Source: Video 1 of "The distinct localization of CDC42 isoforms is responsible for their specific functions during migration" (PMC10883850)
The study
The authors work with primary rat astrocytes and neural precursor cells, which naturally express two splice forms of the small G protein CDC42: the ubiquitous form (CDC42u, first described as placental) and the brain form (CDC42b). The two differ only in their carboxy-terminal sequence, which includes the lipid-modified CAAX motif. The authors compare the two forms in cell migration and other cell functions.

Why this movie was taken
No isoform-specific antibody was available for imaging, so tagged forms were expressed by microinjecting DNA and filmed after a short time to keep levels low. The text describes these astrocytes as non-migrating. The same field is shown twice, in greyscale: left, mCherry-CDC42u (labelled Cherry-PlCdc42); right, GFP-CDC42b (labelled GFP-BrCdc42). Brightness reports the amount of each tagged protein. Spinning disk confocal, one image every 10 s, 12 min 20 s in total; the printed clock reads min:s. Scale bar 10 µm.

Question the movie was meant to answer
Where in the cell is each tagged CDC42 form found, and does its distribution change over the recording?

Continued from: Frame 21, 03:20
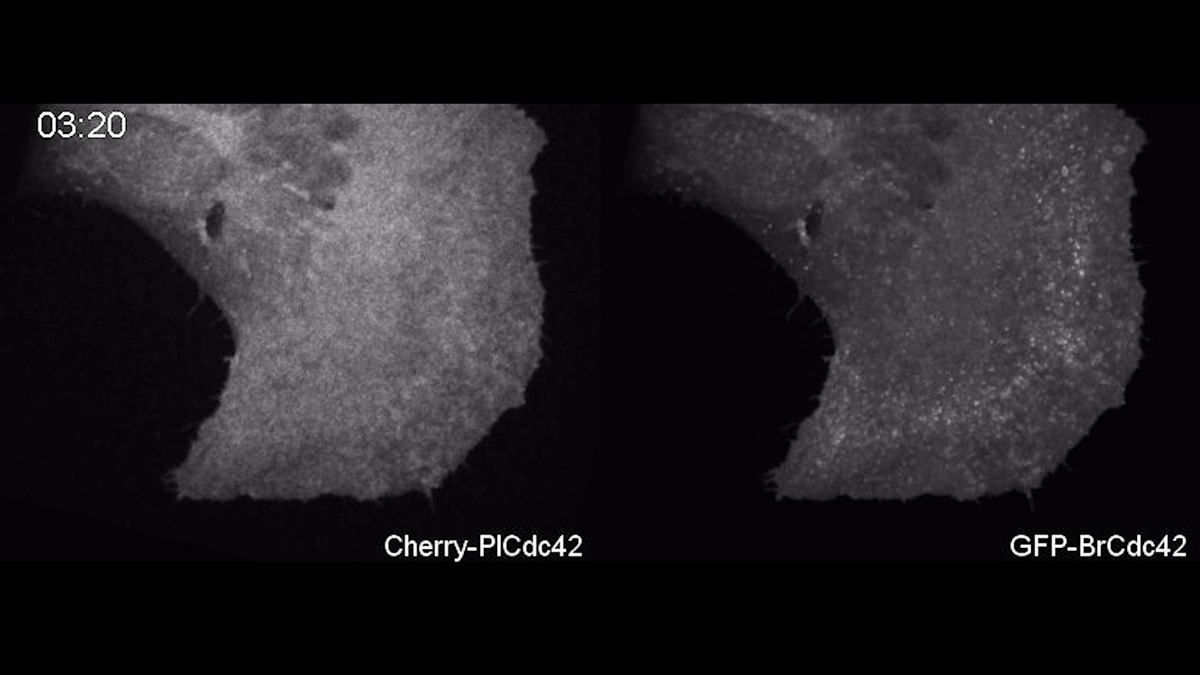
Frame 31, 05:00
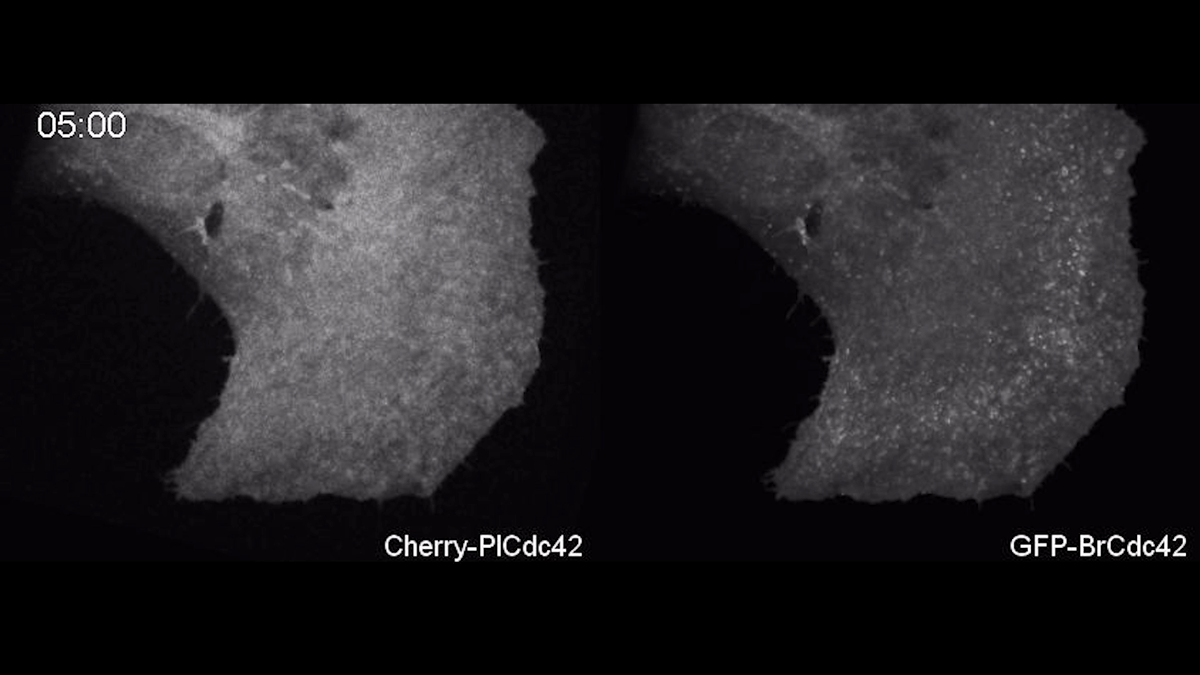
The astrocyte's projection beside the oval gap has grown to its greatest length so far. After the brief dip at 03:20, it is long again by 03:40 and reaches about 2 µm in CDC42b by 04:40, where it stays to 05:00. CDC42u shows the same spur joined to the rim. This is one gradual extension at well under a micrometre per minute, which fits a slowly elongating fold or protrusion better than a ruffle that rises and collapses. The gap itself neither closes nor widens.

At the lower margin, a second spike emerges near the first, which has shortened, and is about 1 µm long by 05:00. The edge between them creeps out by some 0.3 to 0.4 µm as a thin sheet. These are local, probably actin-driven protrusions without advance of the cell.

Near the upper free edge, an irregular CDC42b patch that CDC42u also marked has condensed into a rounded body with a darker CDC42u core. It is probably a closed vesicle whose lumen excludes cytosol, perhaps a macropinosome. CDC42u otherwise stays diffuse, and CDC42b puncta stay banded behind the free edge.

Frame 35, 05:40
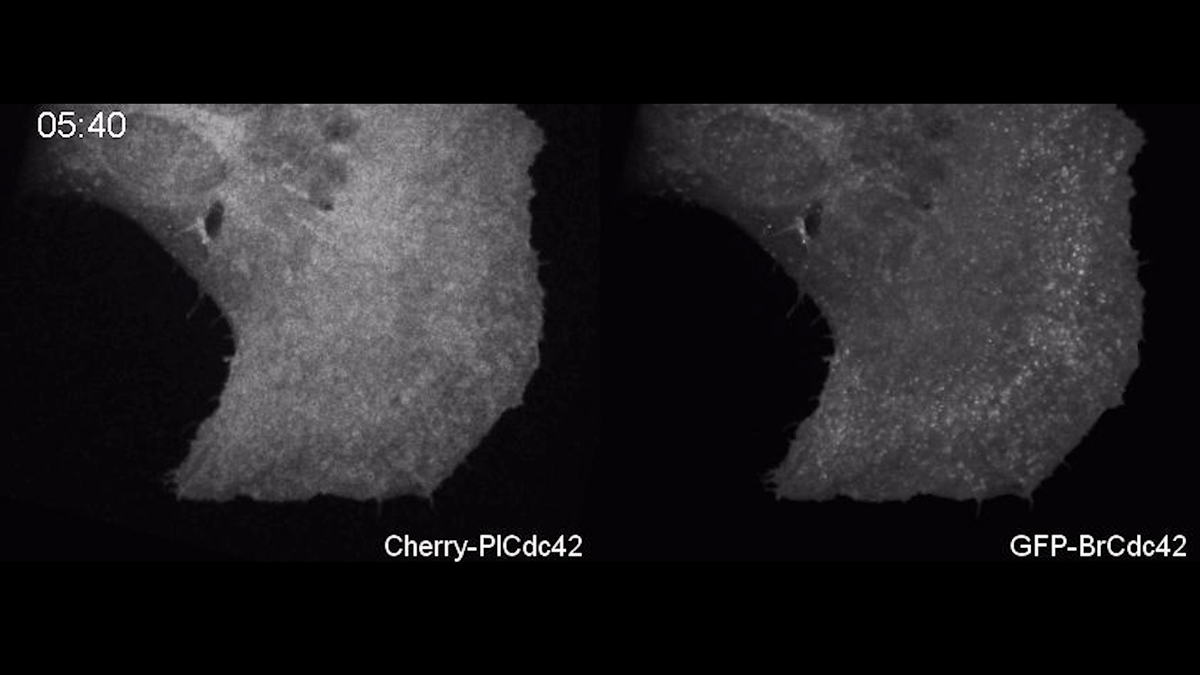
The astrocyte's projection beside the oval gap holds its length: in CDC42b the spur stays at 2.0 to 2.1 µm in every image from 05:00 to 05:40. CDC42u shows the same spur and rim, with a weaker tip at 05:30 that returns at 05:40. Since CDC42b does not waver, that flicker is noise in the brighter CDC42u haze and not membrane flattening. A projection that keeps its length for forty seconds is probably a stabilised fold or filopodium-like process.

Deeper in the cell, the CDC42u spot nearer the gap looks fainter at 05:40, but CDC42b still marks it brightly in the same place, so the compartment persists. The rod is also slightly fainter, within its usual variation. The oval outline of the probable nucleus is clearer in both signals, which could come from a small focus or height shift. None of this shows CDC42u leaving those structures.

The second spike at the lower margin is still present. CDC42b puncta remain banded behind a stationary free edge, with no sign of either form being redistributed.

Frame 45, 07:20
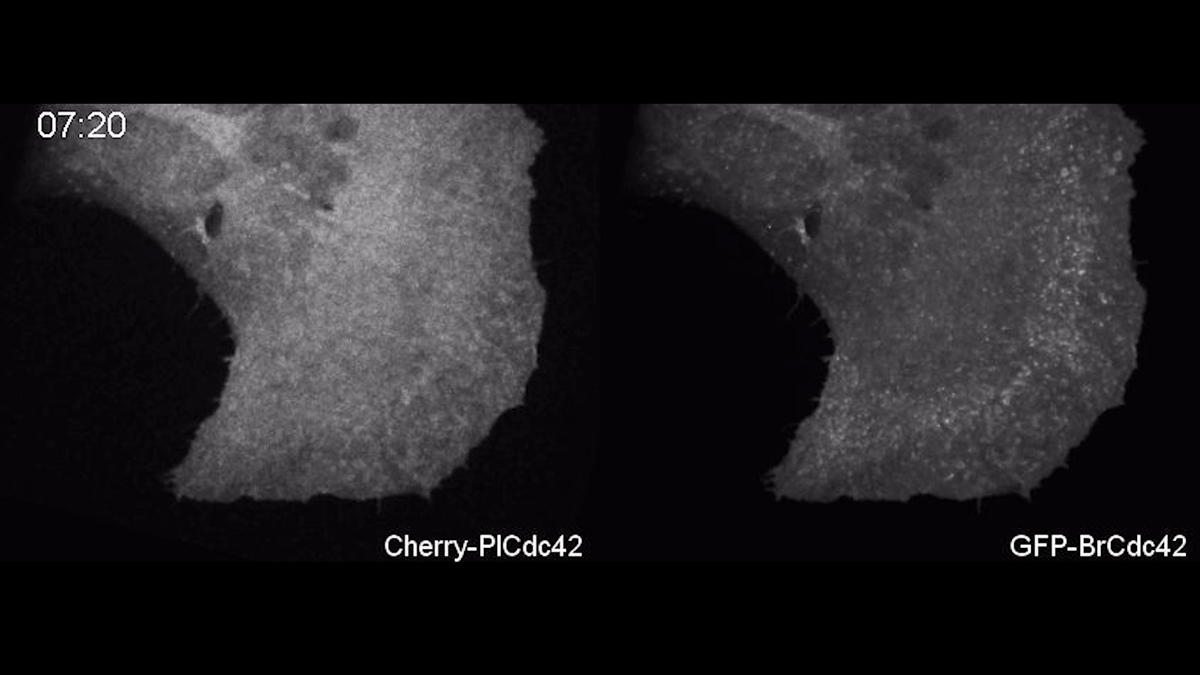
The astrocyte keeps the same steady state for another 100 seconds, with a stationary free edge, CDC42u mostly diffuse and CDC42b puncta banded behind that edge. Beside the oval gap, the projection is still about 2 µm long at 06:10 to 06:20 and bends as it swings in the following images. By 07:20 it is around 1.6 µm and faint at its tip, so it may be starting to shorten. Both forms mark it, again favouring a shared fold or protrusion.

At the lower margin, the second spike reaches about 1.5 µm near 06:30 while the first keeps shrinking, so the edge is exchanging filopodia without moving.

Near the upper free edge, two rounded CDC42b bodies 0.8 to 1 µm across are now distinct beside the margin, one faintly ring-like, with another deeper in the band that has been there from the start. CDC42u dips in their centres and makes a weak ring around the outermost. They are therefore probably vesicles whose lumen excludes cytosol, with CDC42b on the limiting membrane and a little CDC42u at most. The small puncta likewise carry about 10% more CDC42u than their surroundings.

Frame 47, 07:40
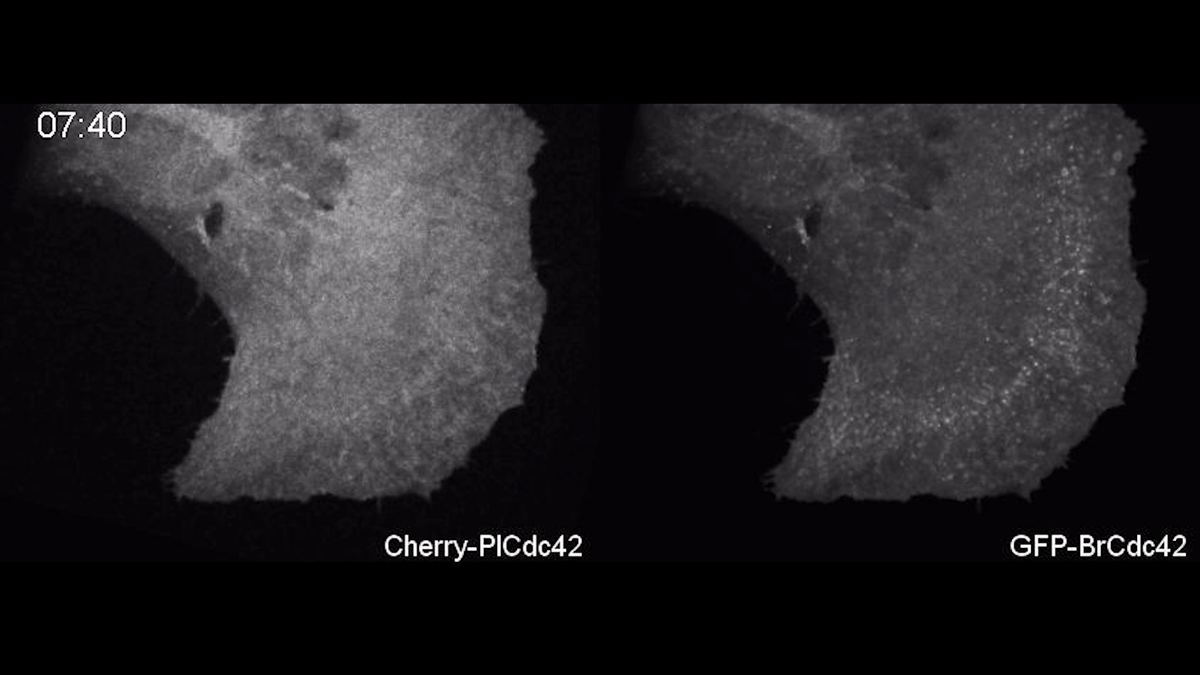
The astrocyte keeps its overall steady state, with a stationary free edge and the two CDC42 forms still separately distributed. The larger, rounded CDC42b structures near the upper free edge stay in nearly the same place for these twenty seconds. That makes chance overlap of puncta less likely and supports vesicles, perhaps enlarged endosomes, carrying CDC42b on their limiting membrane, with little net transport.

Deeper in the cell from the oval gap, short CDC42u streaks stand out from the haze at 07:40, in the same places as at 03:00, and CDC42b marks them weakly. They are standing features, probably folds or small membranes, that become easier or harder to see with noise and small changes of focus. They do not report CDC42u newly joining membranes, and most CDC42u remains diffuse.

Beside the gap, the projection is shorter, about 1.2 µm against 1.6 µm at 07:20. Its retreat shows in CDC42b as well as CDC42u, so it is probably a real, slow withdrawal.

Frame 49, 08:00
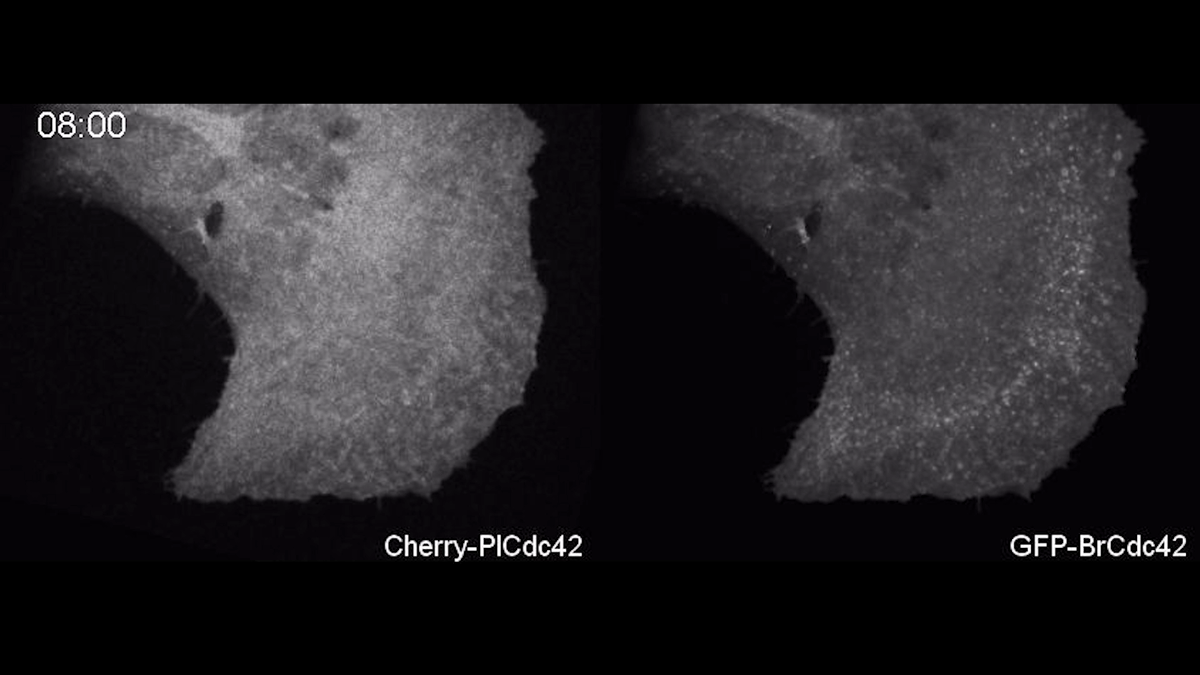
The astrocyte shows no net reorganisation over these twenty seconds. The short CDC42u streaks deeper in the cell from the oval gap look broken into grains at 07:50 and 08:00, but they are still measurably above the haze at the same sites. They are lasting structures seen at low contrast, such as folds or small membranes that both forms share, and not brief CDC42u recruitment. The rod stays visible over the same period, so focus has not been lost.

Beside the gap, the projection toward the concave margin keeps a length of about 1.1 to 1.2 µm in CDC42b, with the same spur in CDC42u. It has stopped shortening for now, and the margin nearby has not moved.

The rounded CDC42b structures near the upper free edge are still in place, which strengthens the case for slow-moving vesicles. CDC42u remains mostly diffuse, with faint grain near the free edge that coincides on average with the CDC42b puncta, and the CDC42b band has not shifted.

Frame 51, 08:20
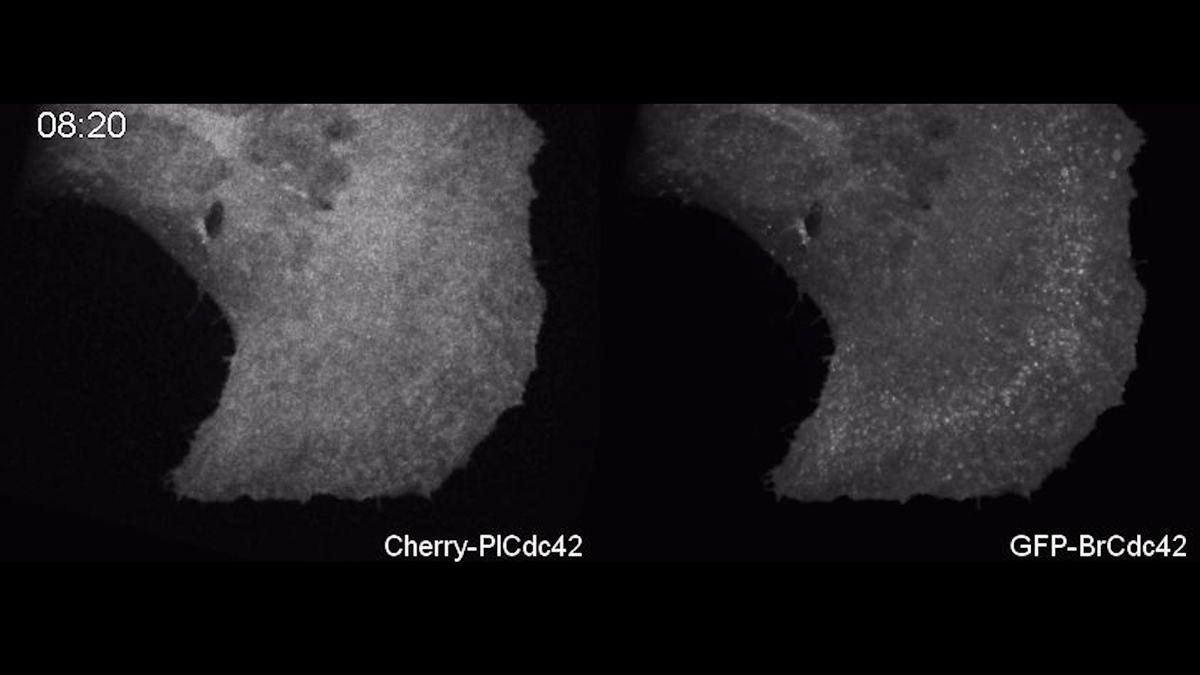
The astrocyte stays in steady state, and the projection beside the oval gap persists. CDC42u alone would suggest a collapse, because its spur is broad at 08:10 and nearly lost at 08:20. CDC42b, imaged in the same cell at the same time points, keeps a spur of 1.2 to 1.4 µm in all three images and an unchanged rim. A membrane fold cannot flatten in one signal and stand in the other, so the loss is probably a passing dip in the CDC42u signal and not membrane movement.

The haze supports this: CDC42u is about 5% dimmer across the whole cell at 08:20, and CDC42b about 3%, as a brief change in illumination or focus would produce. The smoother look of CDC42u and the fainter rod at 08:20 need no loss of a membrane pool. CDC42u still rises at the CDC42b puncta by the same tenth or so. The rounded CDC42b structures near the upper free edge persist, and the puncta band has not shifted.

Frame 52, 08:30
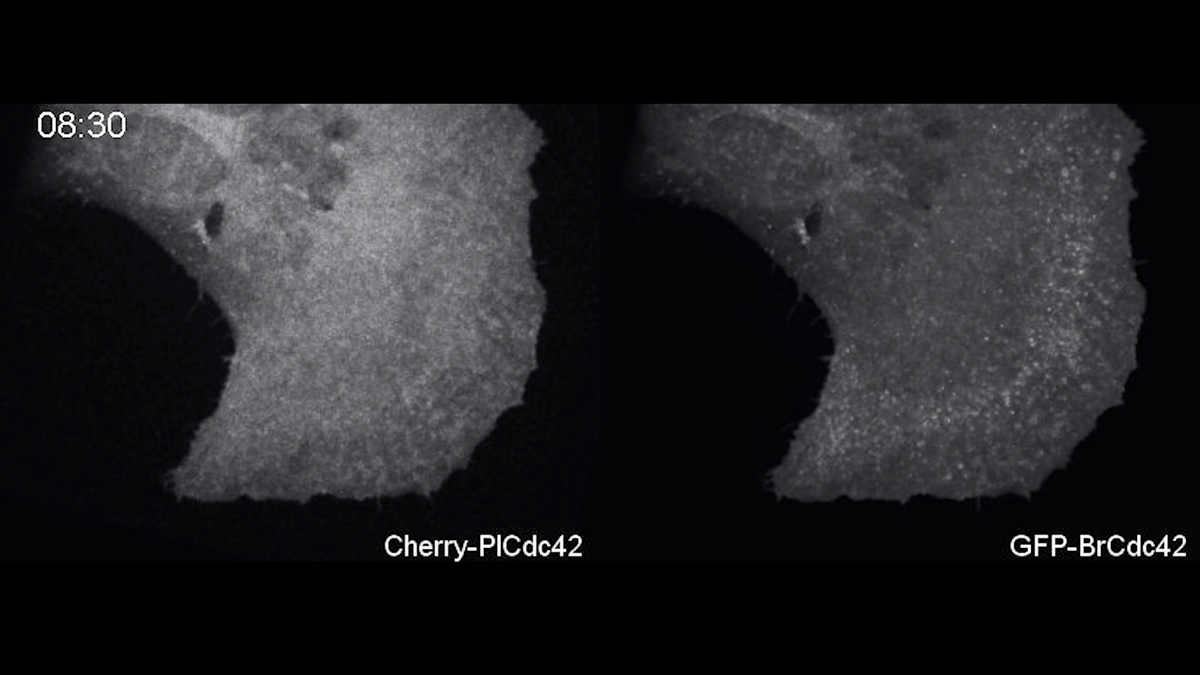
The astrocyte did not visibly reorganise over these ten seconds. CDC42u recovers to its earlier brightness across the whole cell, and with it the spur beside the oval gap and the grain near the lower free edge become distinct again. CDC42b shows the spur at much the same length, 1.2 to 1.3 µm, before and after. The membrane beside the gap was therefore standing all along, and the apparent flattening at 08:20 was a fluctuation in signal.

This also means that the CDC42u pool near the puncta was not lost and regained. The rod is still there, if somewhat blurred. The rounded CDC42b structures near the upper free edge persist, which continues to fit slow-moving vesicles. The margins and the CDC42b band stay put, and neither form shows net redistribution.

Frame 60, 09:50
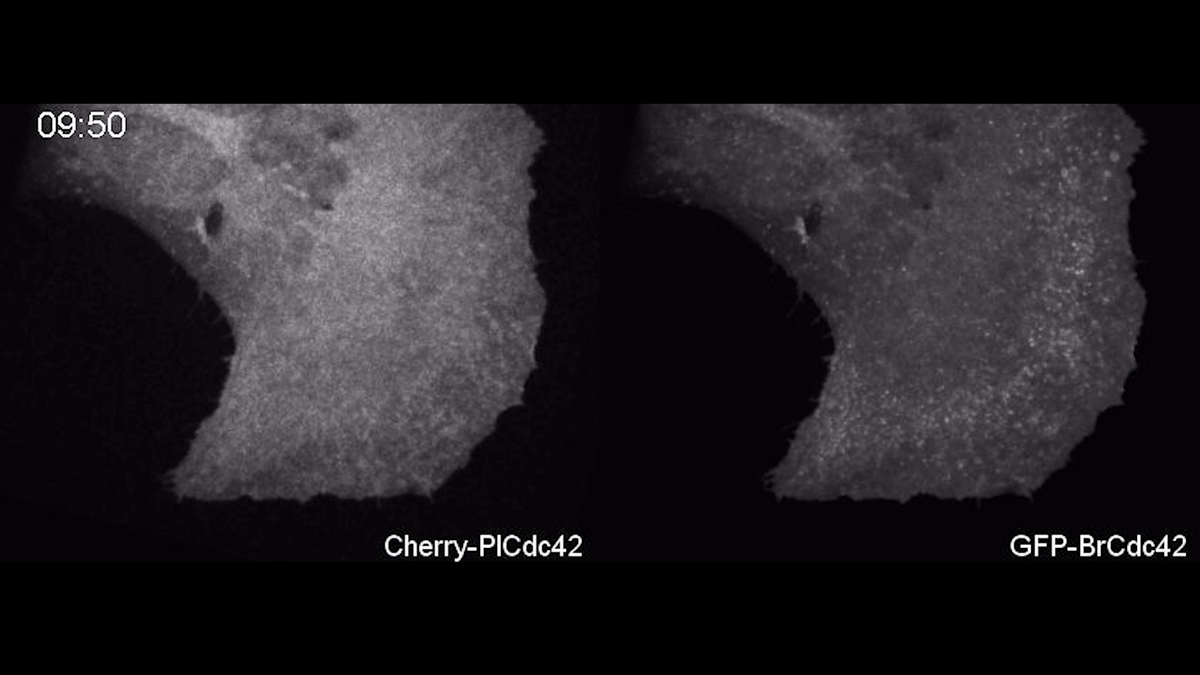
The astrocyte stays in steady state for another 80 seconds: its margins hold, CDC42u remains mostly diffuse, and CDC42b stays on puncta banded behind the free edge. Beside the oval gap, the projection from the shared rim stays short and nearly constant, a little over 1 µm, still without moving the cell. At the lower margin, the second spike has shortened, and the first is only a stub.

The CDC42u rod has now kept its place and approximate length for nearly ten minutes. That favours a stable fold or elongated organelle over a Cdc42-linked endocytic carrier; in HeLa cells the GRAF1 coats on such carriers last only about 10 to 20 s (PMC4712783). The small spots beside it are distinct again at 09:40 and 09:50.

The rounded CDC42b structures near the upper free edge persist. One close to the margin looks more filled than ringed at 09:50, perhaps because the confocal plane cuts nearer the top or bottom of a vesicle. A smaller one beside it has begun to move inward, by about half a micrometre since 09:00.

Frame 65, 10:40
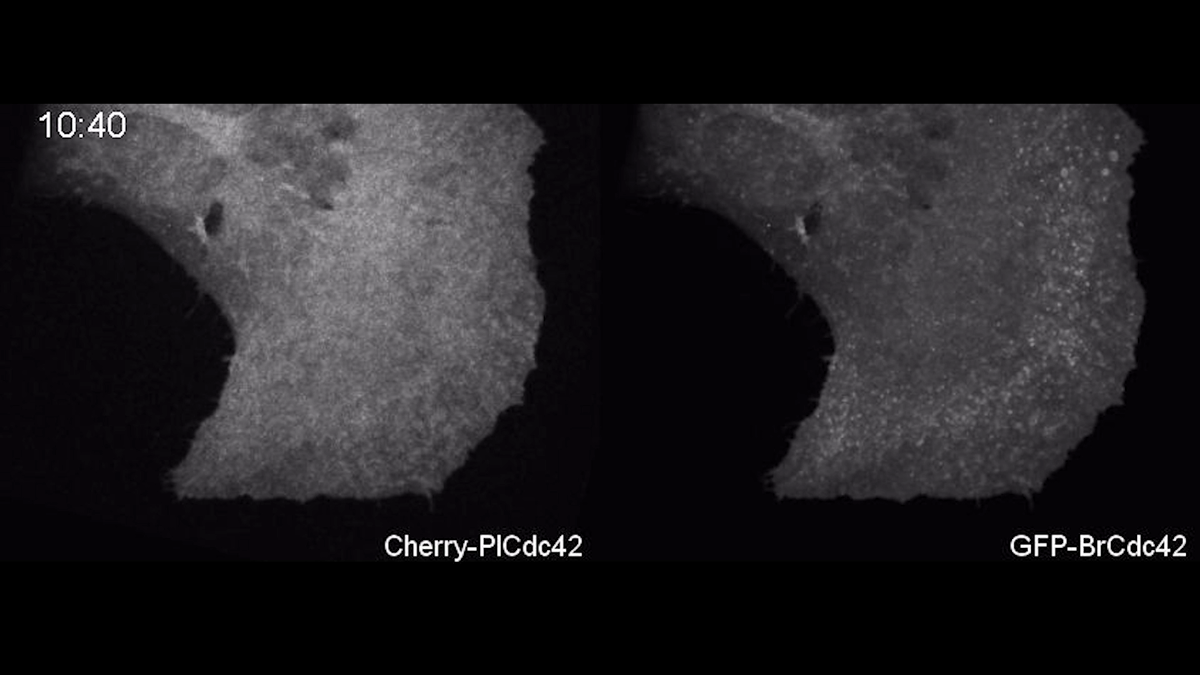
The astrocyte remains in steady state: its margins hold, CDC42u is still mostly diffuse, and CDC42b keeps its band of puncta behind the free edge. Beside the oval gap, the projection is slowly being lost, from about 1.1 to 0.8 µm in CDC42b, with the rim unchanged in brightness. Both forms mark what is left, so this still looks like one shared fold or protrusion withdrawing.

The CDC42b puncta keep the same size and contrast, and the rod keeps its CDC42u signal, although both can look softer in single images. There is thus no sign of vesicle swelling or of CDC42u leaving the rod.

At the lower margin, the first spike has begun to lengthen again while the second has almost gone. The larger rounded CDC42b structures near the upper free edge stay within a few tenths of a micrometre of where they were, and at least two now look filled. That fits slow-moving vesicles whose ring or disc appearance depends on where the confocal plane cuts them, though membrane and luminal signal cannot be separated here.

